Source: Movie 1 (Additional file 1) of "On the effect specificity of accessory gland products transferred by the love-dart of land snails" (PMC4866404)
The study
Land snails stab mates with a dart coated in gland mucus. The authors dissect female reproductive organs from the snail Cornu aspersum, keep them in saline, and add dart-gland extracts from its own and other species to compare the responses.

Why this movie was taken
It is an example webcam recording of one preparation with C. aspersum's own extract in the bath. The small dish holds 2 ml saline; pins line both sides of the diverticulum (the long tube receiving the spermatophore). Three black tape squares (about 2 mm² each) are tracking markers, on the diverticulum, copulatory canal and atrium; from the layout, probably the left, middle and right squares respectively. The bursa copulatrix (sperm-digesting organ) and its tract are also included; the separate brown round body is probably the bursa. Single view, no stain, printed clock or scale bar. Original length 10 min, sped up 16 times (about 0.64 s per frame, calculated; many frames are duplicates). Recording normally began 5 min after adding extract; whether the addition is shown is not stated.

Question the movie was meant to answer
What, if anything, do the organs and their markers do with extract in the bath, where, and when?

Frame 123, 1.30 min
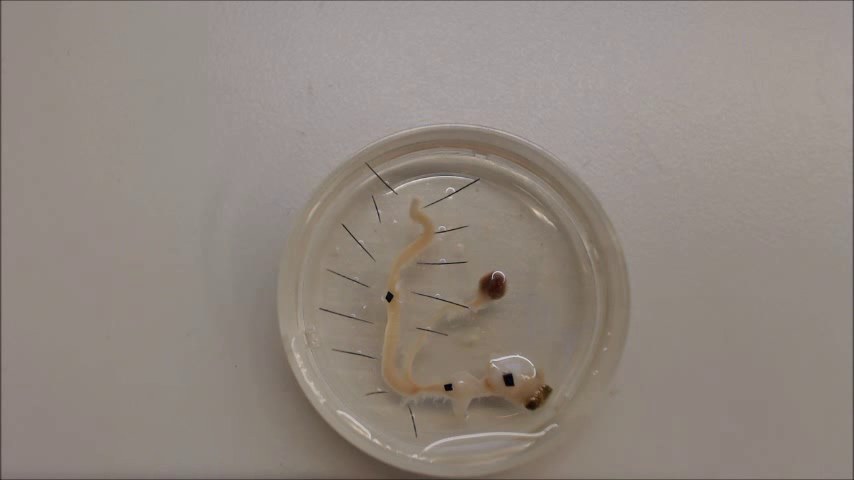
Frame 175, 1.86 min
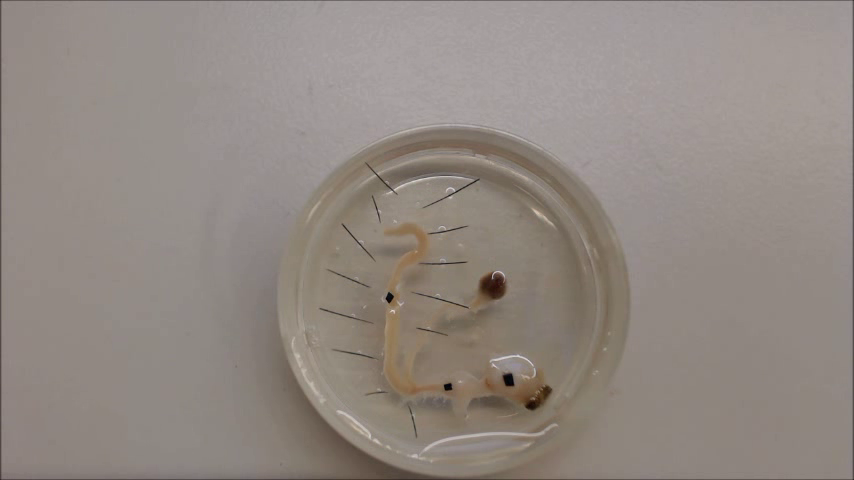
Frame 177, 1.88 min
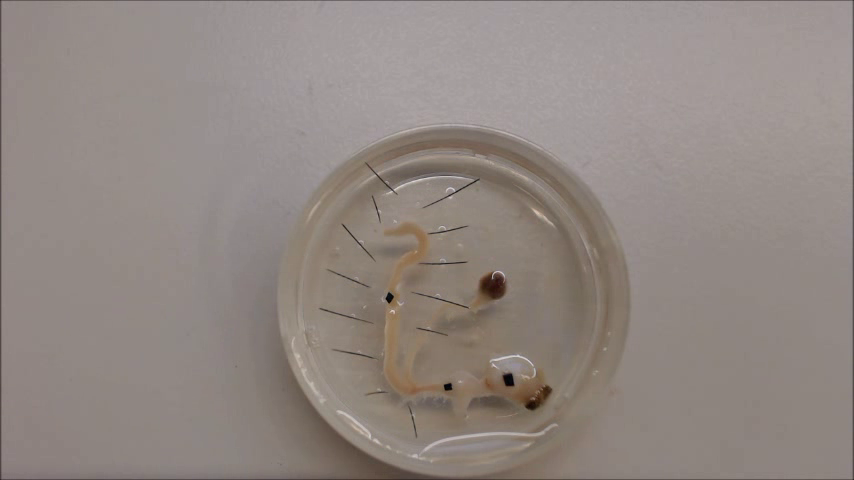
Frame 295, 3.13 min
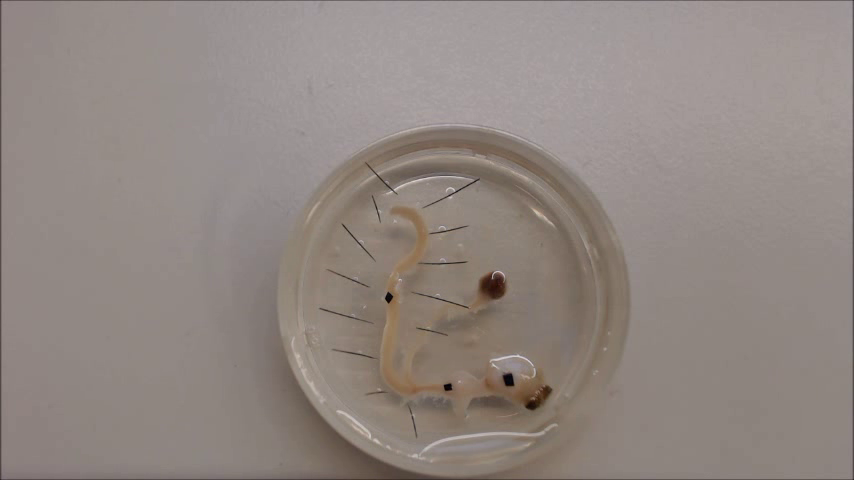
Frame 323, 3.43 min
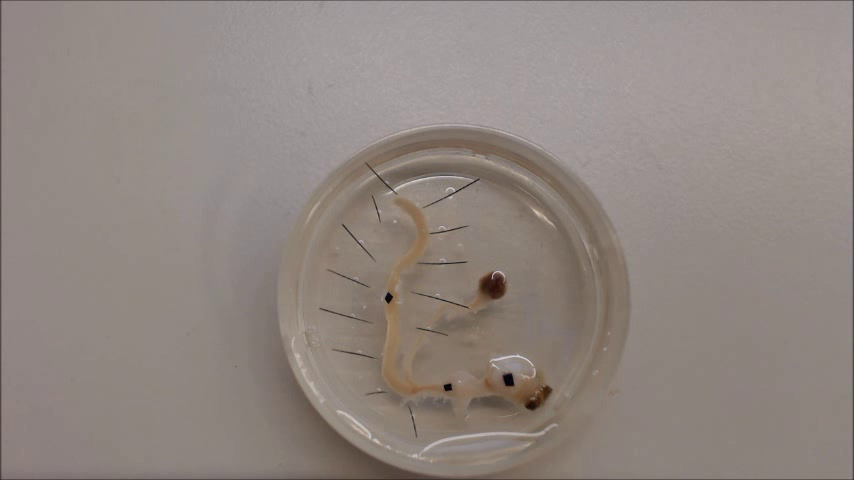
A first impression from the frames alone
The isolated diverticulum repeats bends that start at the tip, and some move toward the canal. Seen: the free end starts new bends at about 0.7, 3.8, 5.9 and 8.5 min. In the second round an elbow moves a little over two tube widths toward the square (4.1-4.75 min). The first and third rounds show smaller shifts the same way, and in the fourth a new elbow forms below an opening tip hook. Established: dart mucus is reported to start contractions of the diverticulum in this species. Inference: the tip may hold a slow pacemaker, or each wave may restart once the last has ended. Bends moving tip to canal would tend to push contents outward, not draw a spermatophore inward, so direction matters for function. The background does not mention travelling one-sided bending. Four onsets are too few to prove a rhythm, and there is no saline control.

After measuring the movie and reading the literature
Snail reproductive tube bends, mostly without fixed direction
In one isolated snail reproductive tube with dart-gland extract in the bath, two of four bends clearly crept from near the blind end toward the exit, but others stayed or drifted back, so a tip-driven rhythm is not shown.

The diverticulum is the blind tube in which a garden snail receives a partner's spermatophore. Dart mucus is already reported to make it contract, and this movie was published as an example. The finding under test says that bends repeatedly start at the tip and move toward the canal.

The decisive controls (saline alone, inert tube, cut tip, nerve block, other preparations) do not exist in these files. The one test of overall direction came out against the claim: in half-minute blocks, bending moved toward the tape square in 5 of 17, toward the tip in 5 and neither way in 7. The lag between near-tip and near-tape bending also reverses with the window.

What remains is narrower. The bends are real, large and visible by eye, and 2 of 4 rounds travel toward the tape. In the second, traced automatically, the sharpest point went from 96 to 60 px above the tape in 1.2 min. In the third it went from 88 to 62 px, but part of that path was digitised by hand around self-contact, and its automatic portion alone does not exclude zero. The first bend mostly grew in place and then drifted back. The second grew from what was left of it. The fourth did not travel.

The movement is probably active. In rounds 1-3 the tape-marked base ranged 1-3 px while the tip ranged up to 66 px. Contact with pins or the water surface, suggested by glints and a lifted shadow, may shape elbows. Canal movement preceded 2 of 4 onsets but not the 3.8 min one.

The paper states that contraction waves spread through the organs' entire length. All five figures show anatomy, marker displacement, counts, percent response and length, not bending or direction. A small methodological point is that an approximate version of its counting rule finds no diverticulum peak during rounds 1 and 2, though without the control period this is not its real count.

Cause and function are untested: no pacemaker, no extract effect, no emptying of the tube. No moving constriction was resolved. The only other movie, 50 s with a different extract, neither repeats nor refutes the bends. The original 1998 study was not available and may already describe direction. This is a modest detail of a known contraction response, in one preparation.

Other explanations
1. Passive buckling or sliding on pins and water surface. For: elbow glints at 4.75, 6.9 and 8.8 min and a detached shadow. Against: rounds 2 and 3 start before the glints; base nearly still. About 15% as main cause; probably sharpens elbows.
2. Pull by canal or atrium. For: the paper warns of it; canal moves at 0-0.6 and 5.6-6.1 min, before 2 of 4 onsets (0.7, 5.9 min), and at 9.25 min. Against: canal moves at most 0.13 px per 5 s in round 2. About 10% as main mechanical cause; signalling is untested.
3. No preferred direction in general. For: 5/5/7 split, flipped lag, 1 to 2 of 4 rounds not travelling. Against: rounds 2 and 3 move smoothly over 26-36 px. About 50%; compatible with active contraction.
4. Spontaneous activity independent of extract. The control period is not shown and the paper's example control has 2 starred contractions (Fig. 2). Cannot be excluded.

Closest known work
Nearest: PMC4866404 (opened, source): contractions of this organ and waves through its entire length. Left as new: only the direction and bend shape of 2 rounds in one preparation, and the marker's poor registration of 2 bends.
PMC5358325 (opened by keyword): cites this movie; dart mucus initiates contractions of the blind duct, possibly easing uptake; studies shortening. No direction found.
PMC5743536 (opened by keyword): same summary of contractions; no direction found.
PMC1080126 (opened by keyword): anatomy and sperm exit via the spermatophore tail; nothing on contraction direction found.
PMC3722094 (opened by keyword): no match.
Koene and Chase 1998: not found in PMC and not read. I recall peristaltic contractions being described there; it may already give direction.

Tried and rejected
- Net direction over the movie: 5 toward tape, 5 toward tip, 7 neither; directional rhythm rejected as unproven.
- Lag test: sign depends on window.
- Round 3 on automatic frames only: CI touches zero.
- First tracing script gave no output; automatic paths failed at self-contact and glints, replaced by hand points.
- Curvature within about 6 px of the tape: marker artefact, excluded.
- Waves below the tape: faint patches, not clearly travelling.
- Travelling constriction: not resolved.
- Movie 2 curvature: trace unreliable at the tip, last window failed.
- Scale from tape squares: apparent areas disagree; no mm speeds.
- Canal as trigger: precedes 2 of 4 onsets, not the 3.8 min one.

